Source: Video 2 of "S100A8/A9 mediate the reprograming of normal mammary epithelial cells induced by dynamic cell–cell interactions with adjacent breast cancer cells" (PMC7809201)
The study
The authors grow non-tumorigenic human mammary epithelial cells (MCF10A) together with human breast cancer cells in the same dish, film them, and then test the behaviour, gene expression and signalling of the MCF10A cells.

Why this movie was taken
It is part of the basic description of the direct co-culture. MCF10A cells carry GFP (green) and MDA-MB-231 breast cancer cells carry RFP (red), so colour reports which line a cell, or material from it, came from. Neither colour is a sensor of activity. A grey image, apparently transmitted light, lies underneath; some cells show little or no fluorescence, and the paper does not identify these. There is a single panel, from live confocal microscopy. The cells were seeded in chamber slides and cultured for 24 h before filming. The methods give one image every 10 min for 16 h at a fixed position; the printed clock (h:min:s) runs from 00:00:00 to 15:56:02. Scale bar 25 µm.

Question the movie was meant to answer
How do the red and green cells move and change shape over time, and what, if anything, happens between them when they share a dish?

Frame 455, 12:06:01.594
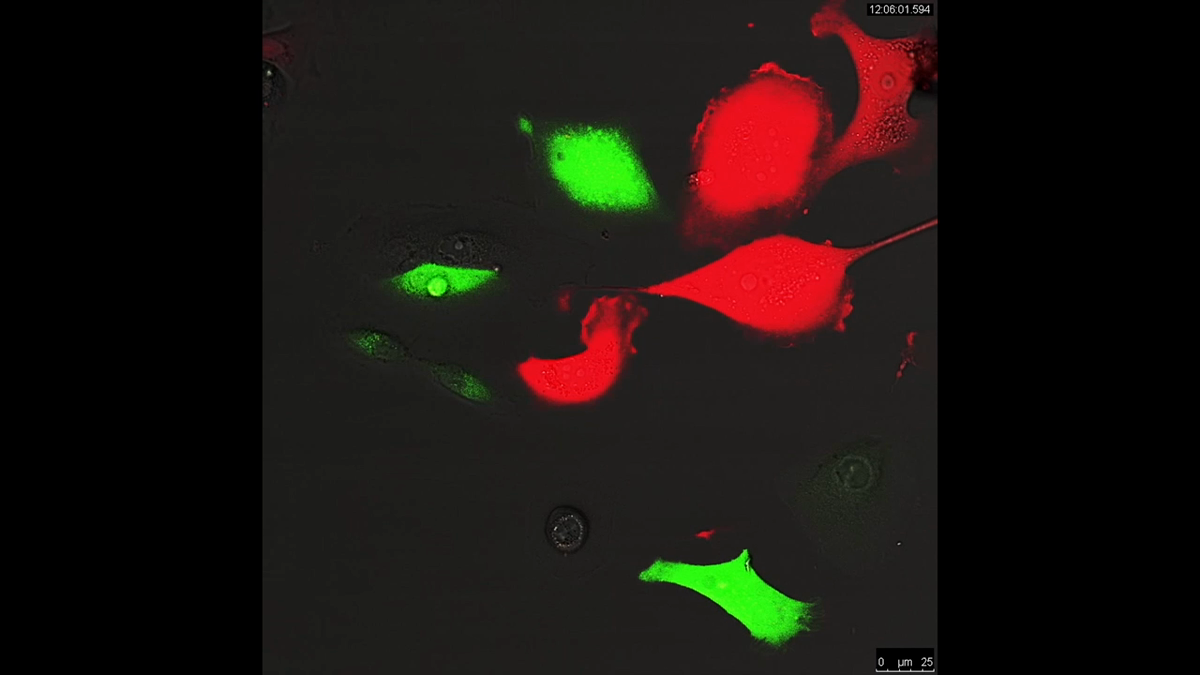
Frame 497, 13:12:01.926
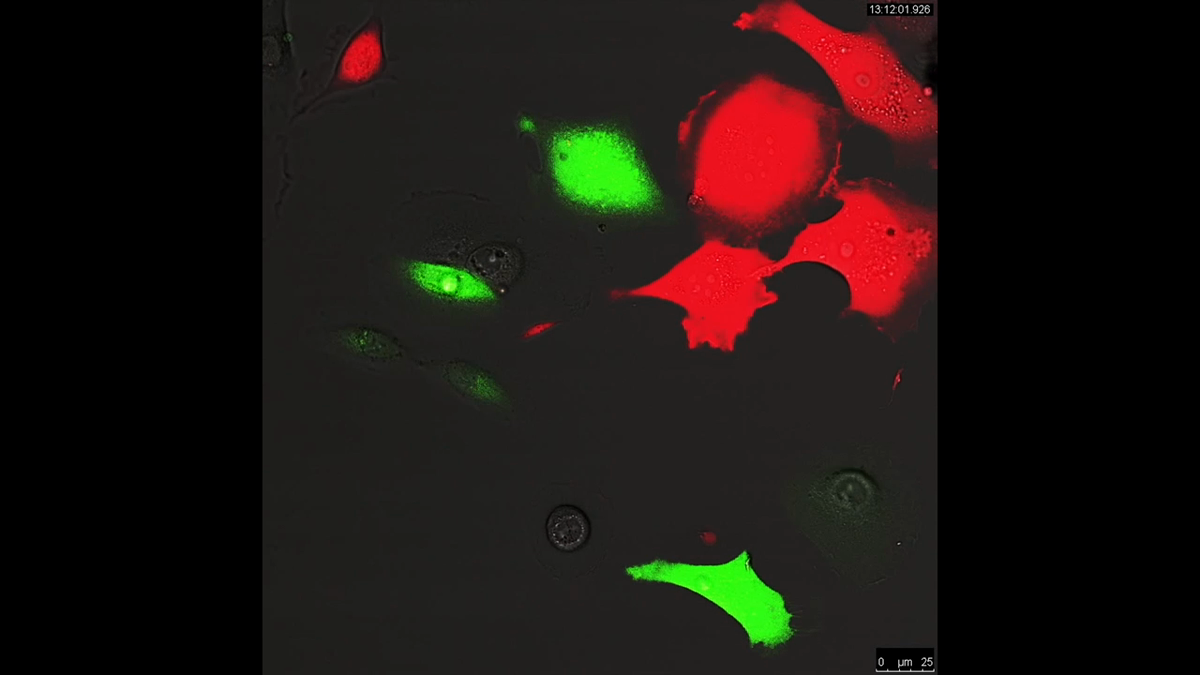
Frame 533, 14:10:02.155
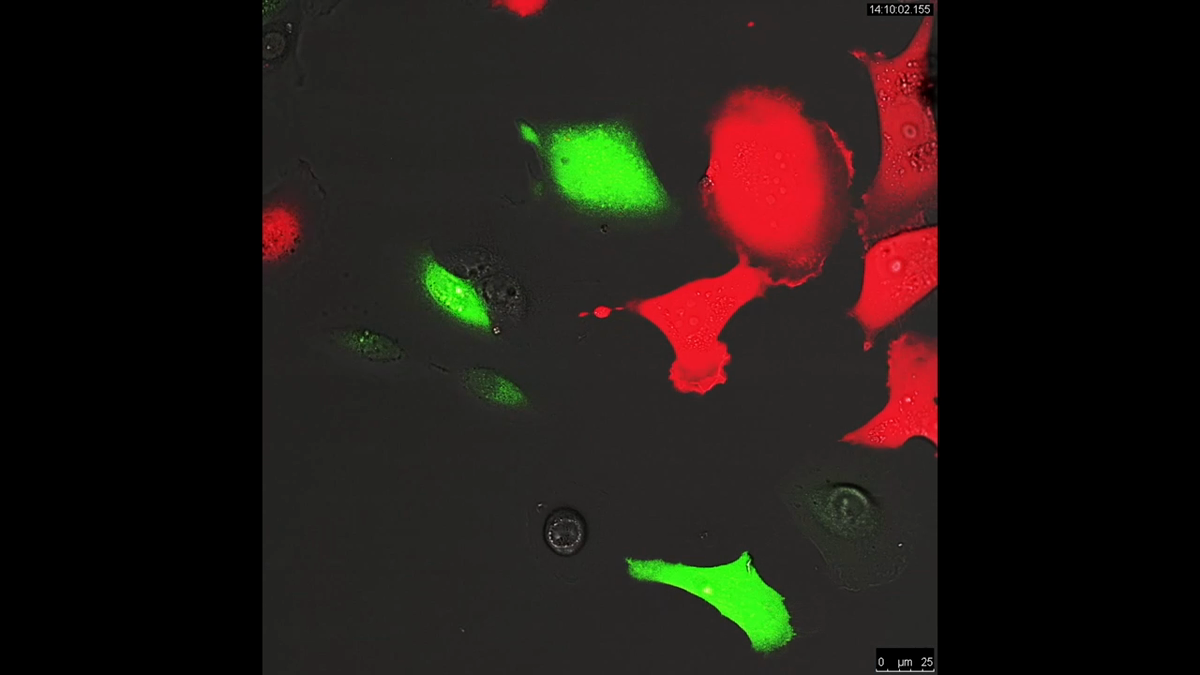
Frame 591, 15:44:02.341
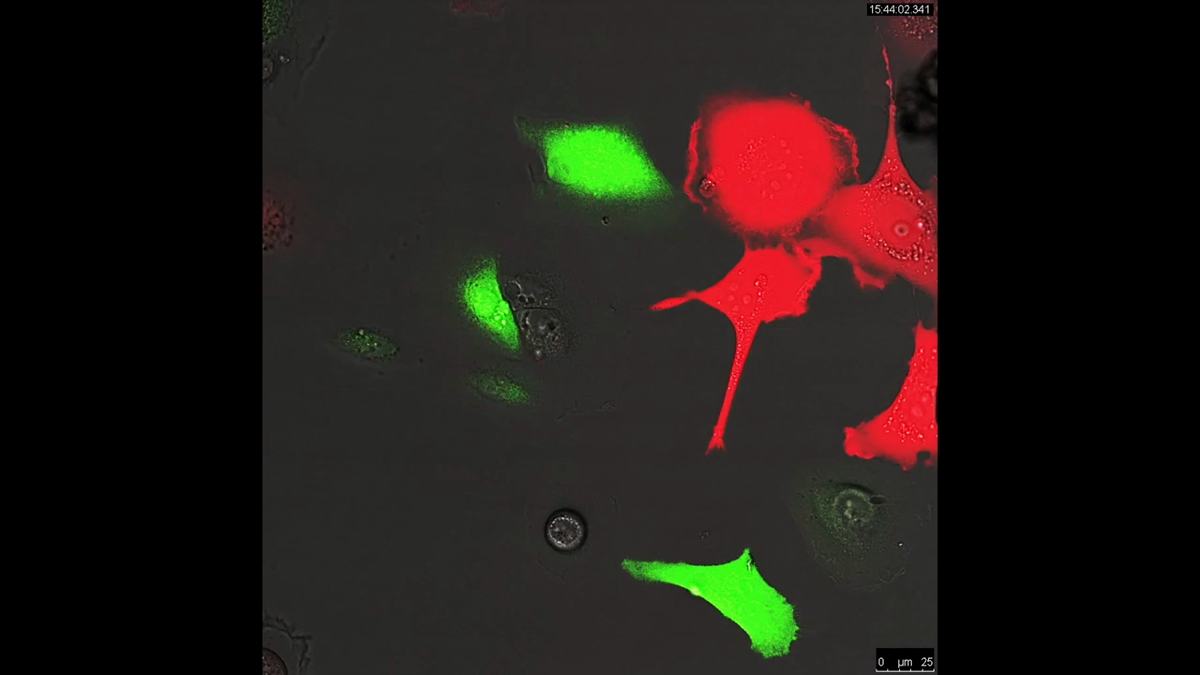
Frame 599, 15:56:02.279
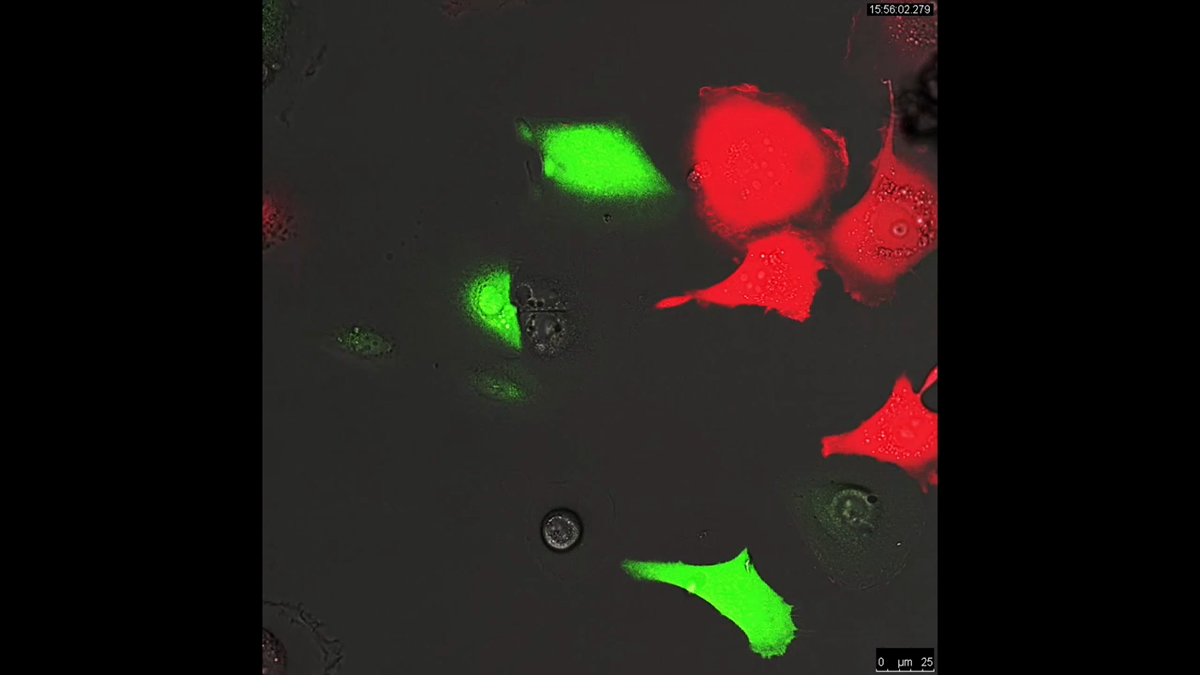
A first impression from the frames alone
An MCF10A cell and its unlabelled partners turn around each other as a doublet while drifting toward the cancer cells. Seen: at about 11:22 to 12:06 the unlabelled body lies above the spindle-shaped MCF10A cell. It then moves progressively to that cell's far flank. The line joining the two turns in one direction by very roughly 60 to 70 degrees by 15:56 (my estimate from contact sheets), while the MCF10A long axis goes from nearly horizontal to steep. The border ends straight, and the group drifts about 20 to 25 µm toward the cancer-cell side, while a fixed round body nearby barely moves. Known: contacting epithelial and endothelial doublets can rotate persistently when confined, and MCF10A clusters rotate in 3D. Inference: this may be spontaneous doublet rotation on open substrate with a shared junction, which would suggest the unlabelled cells are MCF10A that lost or never expressed GFP. The notes treat this as coupling and pivoting, not sustained rotation.

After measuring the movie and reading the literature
Three touching cells slowly wheel around together
In the last hours of the film one green breast cell and two unlabelled sister cells stay in contact and turn clockwise together by roughly a quarter turn or more, as other small cell groups are known to do, but a lone round cell nearby also spins clockwise, so contact is not shown to be the cause.

First what speaks against the finding. The round body that served as a fixed reference spins clockwise on its own, about 265-275 degrees in 16 h, without touching an epithelial cell. Only one of three measured contacting groups turned: the dim-green sister pair in this film and one group in Video 1 did not. No junction stain, lineage marker or monoculture film exists among the files.

What is seen is still clear. An unlabelled cell touching the brighter GFP cell divides at about 05:30, and its two daughters settle beside that cell. The finding therefore concerns three cells. From about 8 h the line between the daughters turns clockwise, 207 degrees by the end. The line from the GFP cell to the daughters hardly moves until about 11.4 h, then sweeps 152 degrees in 4.5 h. In that window the daughter axis turns 94 degrees and the GFP long axis 74. Image registration that uses no hand-marked angle gives 96 degrees for the trio, with 21 positive and no negative steps, against 0, +2 and -20 degrees in three spread or attached controls; its match quality on the trio is moderate, 0.44. Whole-field rotation is excluded.

The motion is not purely rigid. The sisters also advance along the GFP cell and travel 60-67 µm while that cell travels 25. Before 11 h the GFP cell changed shape and its axis went the other way. Shared turning is thus shown for one trio, late in the film only.

The cause is untested. A lamellipodium ahead of the leading sister suggests crawling of cells held together by contact. A passive GFP cell dragged by its neighbours remains possible, and so, less likely, does an outside torque or a clockwise bias shared with the round cell. The sisters carry no detectable colour. Their shape suggests MCF10A, but rotation does not identify them. Movement toward the red cells is one direction in one group.

The passages read, Figs 1 and 2 and the supplement legends do not report rotation. Fig. 1c uses this film for a vesicle; Fig. 2 reports scattering and lower E-cadherin in co-cultured MCF10A. The nearest paper opened, PMC8491951, describes MDA-MB-231 doublets and quadruplets rotating for hours by position swapping; PMC9943890 describes unconfined rotating colonies. What remains new is one mixed trio making less than half a shared turn. It is a new example of a known behaviour, of modest interest. Nuclear tracks in raw data, E-cadherin staining and MCF10A monoculture would be needed to go further.

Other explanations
(1) Sisters crawl round and drag a passive GFP cell, no shared programme: about 0.2. For: sisters move 60-67 µm, GFP 25 µm, and the sister axis turned about 110 deg before f428 while the GFP cell did not follow. Against: GFP axis and patch turn later. Not separable from the best explanation without force or polarity data. (2) A common outside torque, such as medium flow, or a built-in clockwise bias, acting on trio and round cell: about 0.1. For: same sense, and similar registration totals in f428-599 (96 and 78 deg). Against: the round cell turned steadily for 16 h while the trio began late; spread neighbours show 0, +2, -20 deg. (3) Whole-field rotation or stage drift: under 0.01, same controls. (4) Swapped daughters: under 0.03 (closely spaced frames, D1 keeps its speck). (5) Guidance by red cells or the red fragment: not testable, under 0.1. Separate question, identity: sisters as RFP-negative MDA-MB-231, about 0.2 to 0.25; MDA-MB-231 doublets rotate too.

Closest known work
Nearest: PMC8491951 (opened): MDA-MB-231 doublets (57 tracked) and quadruplets on 2D substrate rotate for hours by position swapping, mean periods 305 and 638 min. Same: small cohesive group, turning mixed with sliding. Differs: cancer line alone, many turns. Left as new: one mixed trio with a GFP MCF10A cell, under half a turn. PMC9943890 (opened): unconfined T84 colonies rotate, either direction; larger colonies. PMC10259515 (abstract only): sibling hair-cell pairs rotate up to 180 deg in zebrafish. PMC6527183 (abstract only): endothelial cells show clockwise bias on ring patterns. MCF10A acinus rotation in 3D is recalled, not retrieved.

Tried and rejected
Doublet reading: rejected, three cells. Round body as a non-turning control: rejected, it spins. Phase correlation for drift wandered tens of pixels; replaced by bounded matching (scores often 0.2-0.45, weak) and by following the round body. Optical flow: group +79 deg in f425-597, but spread controls -16 to -28 over f325-597; superseded by registration. Registration synthetic test shares its sign convention with the estimator; the sense is confirmed by the nuclear tracks and by eye. Colour at the sisters' nuclei: no GFP or RFP beyond a few grey levels, so identity is open. Fragmentation of the GFP cell's bright inclusion at about f513-533 noted, not pursued.

